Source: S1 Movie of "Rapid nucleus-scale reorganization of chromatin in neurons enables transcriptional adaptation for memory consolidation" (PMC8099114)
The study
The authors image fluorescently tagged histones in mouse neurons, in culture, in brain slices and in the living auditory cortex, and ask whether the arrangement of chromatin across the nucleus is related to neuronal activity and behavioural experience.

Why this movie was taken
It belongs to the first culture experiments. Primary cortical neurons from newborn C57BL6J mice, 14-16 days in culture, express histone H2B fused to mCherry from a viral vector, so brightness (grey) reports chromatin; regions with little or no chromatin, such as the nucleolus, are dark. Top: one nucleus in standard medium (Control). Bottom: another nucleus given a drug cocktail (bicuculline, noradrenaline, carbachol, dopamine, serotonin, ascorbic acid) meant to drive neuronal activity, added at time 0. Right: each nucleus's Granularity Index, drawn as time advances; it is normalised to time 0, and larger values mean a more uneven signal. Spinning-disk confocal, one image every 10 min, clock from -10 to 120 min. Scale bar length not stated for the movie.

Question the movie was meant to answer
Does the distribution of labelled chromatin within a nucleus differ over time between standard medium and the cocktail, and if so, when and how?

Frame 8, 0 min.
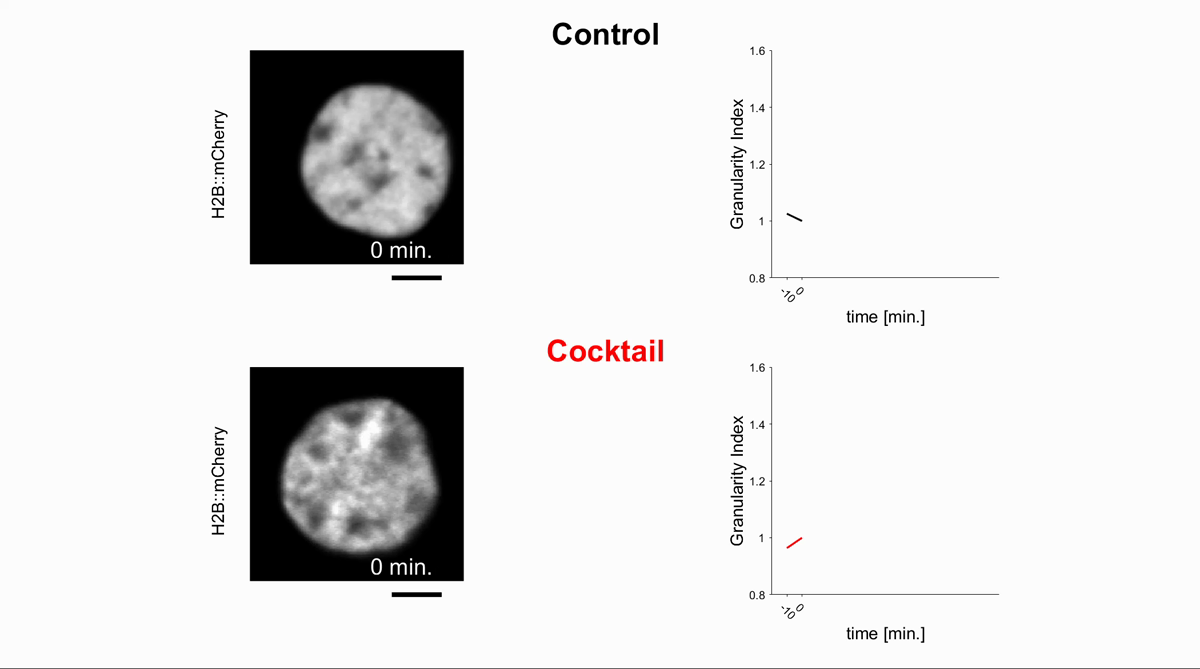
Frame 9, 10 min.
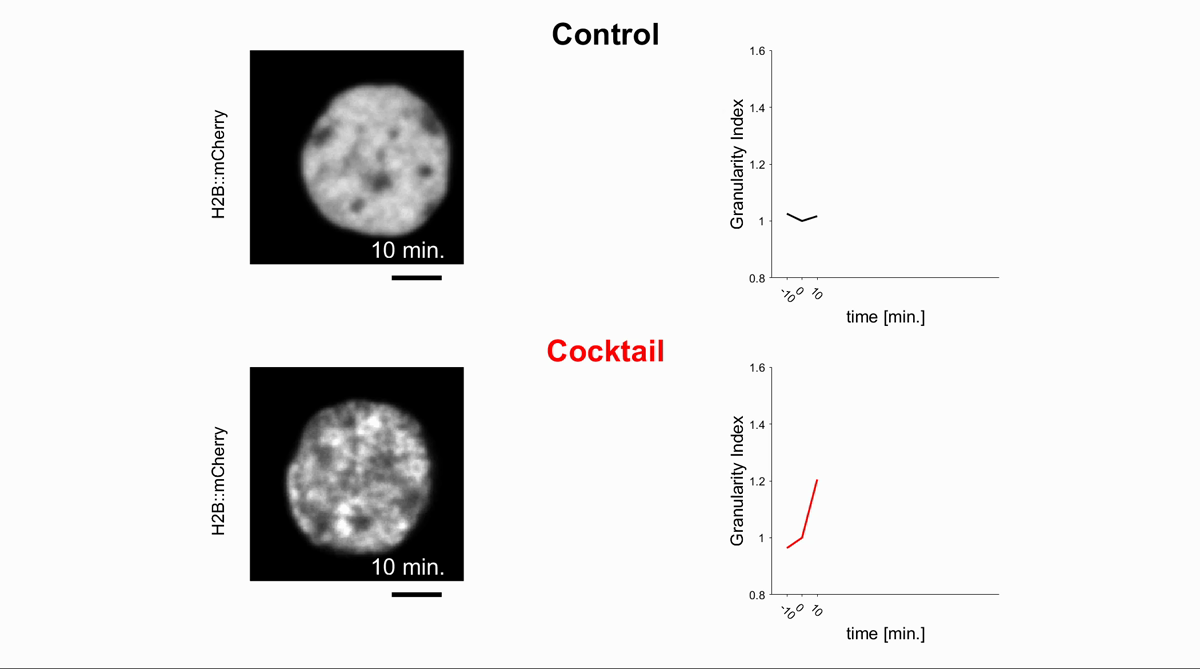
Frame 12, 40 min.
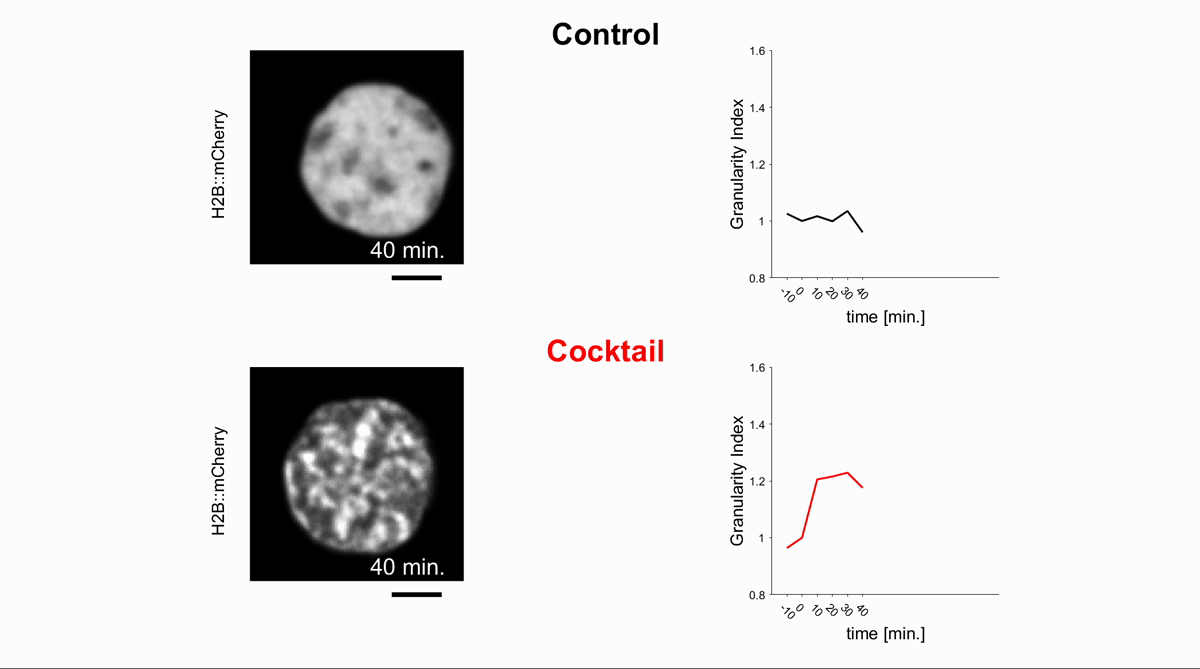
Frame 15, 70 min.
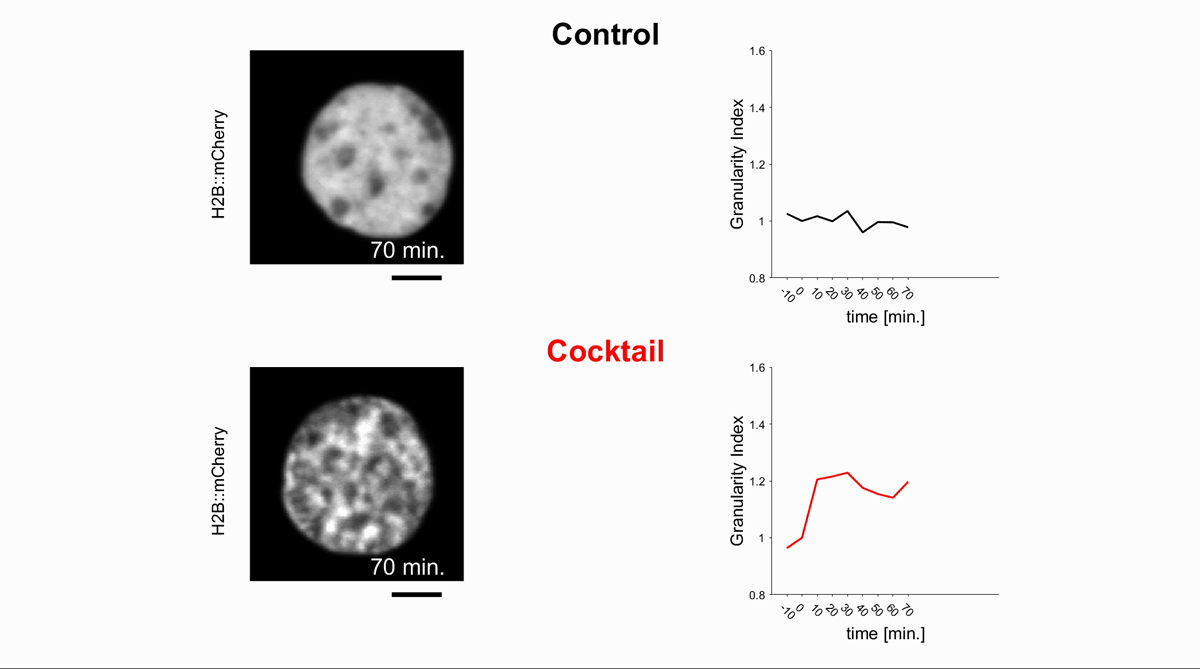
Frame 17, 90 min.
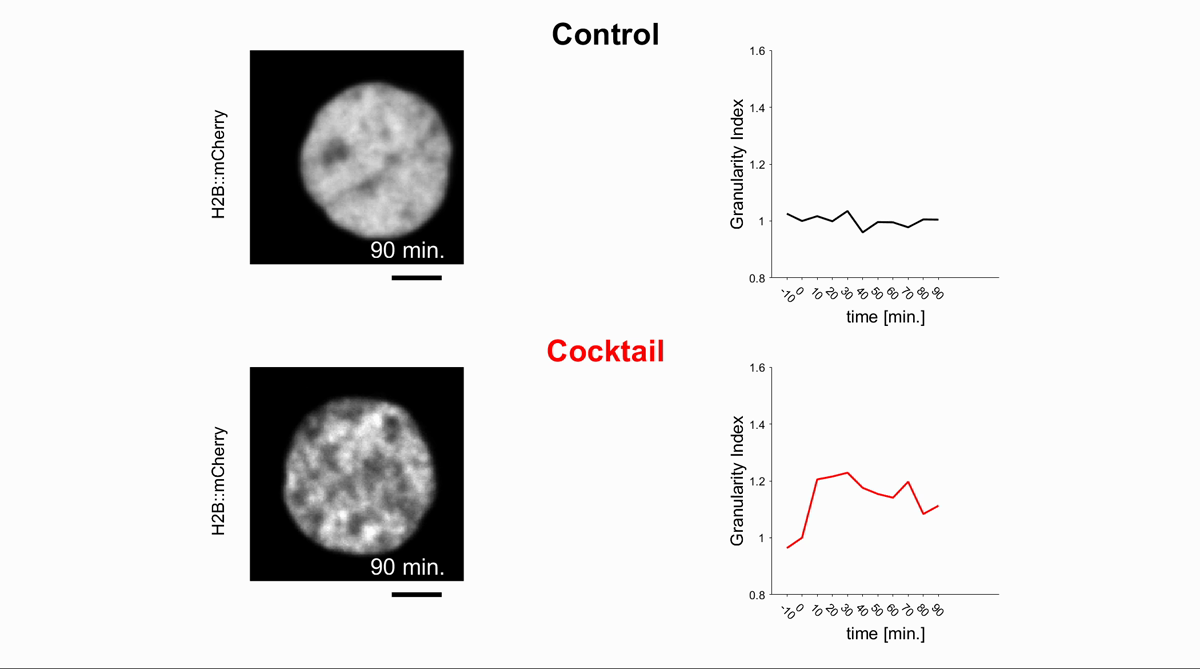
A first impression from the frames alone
Chromatin compaction is fast, nucleus-wide and reversible within one two-hour record, apparently with the drugs still present. Frames show fine clumps by 10 min, strongly contrasted strands and blocks from 20 to 60 min, then a soft mesh by 90-120 min; the index goes 1.0, about 1.2, then about 1.07. A rise within one frame and a decay over an hour suggest a reversible physical or ionic state rather than slow histone replacement (inference). The background asks about a difference over time but does not predict recovery. Receptor desensitisation, homeostatic damping, drug breakdown, restored ATP or ions, and slow defocus could each end the response.

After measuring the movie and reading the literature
Drug-induced chromatin clumping in neurons fades within two hours
In 6 of the 9 drug-treated nuclei shown in three movies, chromatin clumps within 10-20 minutes and most of that contrast fades by two hours with no washout described, as the source paper itself reports; the other 3, all photolabelled, stay mostly clumped.

In the treated nucleus chromatin clumps quickly and then softens, as the first reader said. Mid-scale contrast doubles from 0.052 to 0.101 by 20 min, reaches 0.115 at 50 min and is 0.055 at 120 min; the control stays at 0.032-0.039. How complete the recovery is depends on the measure: contrast loses 96% of its rise, the published index about 70%, from 1.23 to 1.07. The index also peaks at 30 min while contrast peaks at 50-60 min, so it should not be used to time the decay of contrast.

Defocus was the main worry. Blurring a clumped frame until its contrast matches 120 min leaves a softer rim and less fine texture than the real frame, in this nucleus and in 5 of 5 in S2 Movie. Planar blur is only a stand-in for axial drift, and stacks are not available.

The response appears in 9 of 9 treated nuclei across three movies, and none of the S2 controls (0 of 5) or cocktail+BDM nuclei (0 of 5) reaches the treated range. Recovery does not appear in all: 6 of 6 in S1-S2 lose at least 88% of the contrast rise, though one has a poor time-0 image and the S2 index remains near 1.1-1.2. In S3, 0 of 3 photolabelled nuclei recover; they lose 20-31%. So recovery holds for 6 of the 9 shown, and the reader's own refuting case, nuclei that stay clumped under drug, partly exists.

The cause is untested. A calcium or energy load is plausible, because depolarisation clusters neuronal chromatin reversibly and ionophore or ATP loss compacts it in HeLa cells. BDM blocks most of the change but also c-Fos induction, so it does not isolate a nuclear motor. DNA-damage signal also rises with cocktail in fixed cells. No calcium, ATP or two-hour firing record exists here; vehicle and replenishment tests are not described in what I read. Drug persistence rests on treatment bars and no described washout.

The finding is already in the source: its Results call the effect 'transient' within two hours and cite this movie, and Fig 1 is titled accordingly. Fig 1D gives no recovery statistic, and the passages I read do not discuss the persistent nuclei visible in Fig 2E. That difference is the only lead left, and it rests on three selected nuclei. The next step is recovered fraction at 120 min for every recorded nucleus, by culture and by photolabelling.

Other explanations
1. Focus or plane change as the whole story, about 7%: section re-chosen from each stack, control view shifts at 70-80 min; blur fails in 6 of 6 recovering nuclei. 2. Actomyosin-driven movement (authors), about 25% as main cause: 20 mM BDM blocks the change but also c-Fos induction, so it may act upstream. Against complete block: BDM cells still rise slightly in the index, 1.000 to 1.050, and gammaH2AX stays above control. 3. Addition or osmotic transient, about 10%: 7% area dip at 10 min, but contrast rises to 50 min, BDM nuclei do not respond, and S2-S3 show no consistent dip. 4. DNA damage or stress: gammaH2AX rises with cocktail in fixed cultures; could accompany or drive clustering, not tested per live nucleus, and gives no time course. 5. What ends it (drug loss, desensitisation, damping, energy recovery) cannot be separated; S1 Fig shows only 120 s of firing.

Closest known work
Nearest: PMC8099114 (source, opened): same result, same nucleus; nothing of the main claim is left as new. PMC6062868 (opened, passages): neurons, high potassium or NMDA, chromatin clustering in minutes, calcium-dependent, reversed after return to control medium; fixed electron microscopy, washout. PMC3694102 (opened, passages): HeLa H2B, ATP depletion compacts within 10 min, reverses 10 min after wash. PMC4635527 (opened, passages): ischaemia-like compaction in HL-1 cells, mostly restored after 60 min recovery. In the last three, recovery follows removal of the stimulus; the source shows it without described removal. Left over as unremarked: weak recovery in the three S3 nuclei.

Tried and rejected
Blur as cause of recovery. Rebuilding the Granularity Index failed. Automatic reading of the S2 plots failed for nucleus 1 and its scale is approximate, so S2 values were read by eye; for S3 only ratios from a check are used. Return of the original pattern: treated correlation with time 0 stays 0.45-0.62, but the control also falls to 0.36 after its view shift, so it cannot be judged. Brightness as a bleaching test: display appears rescaled. First edge-width measures were unusable.

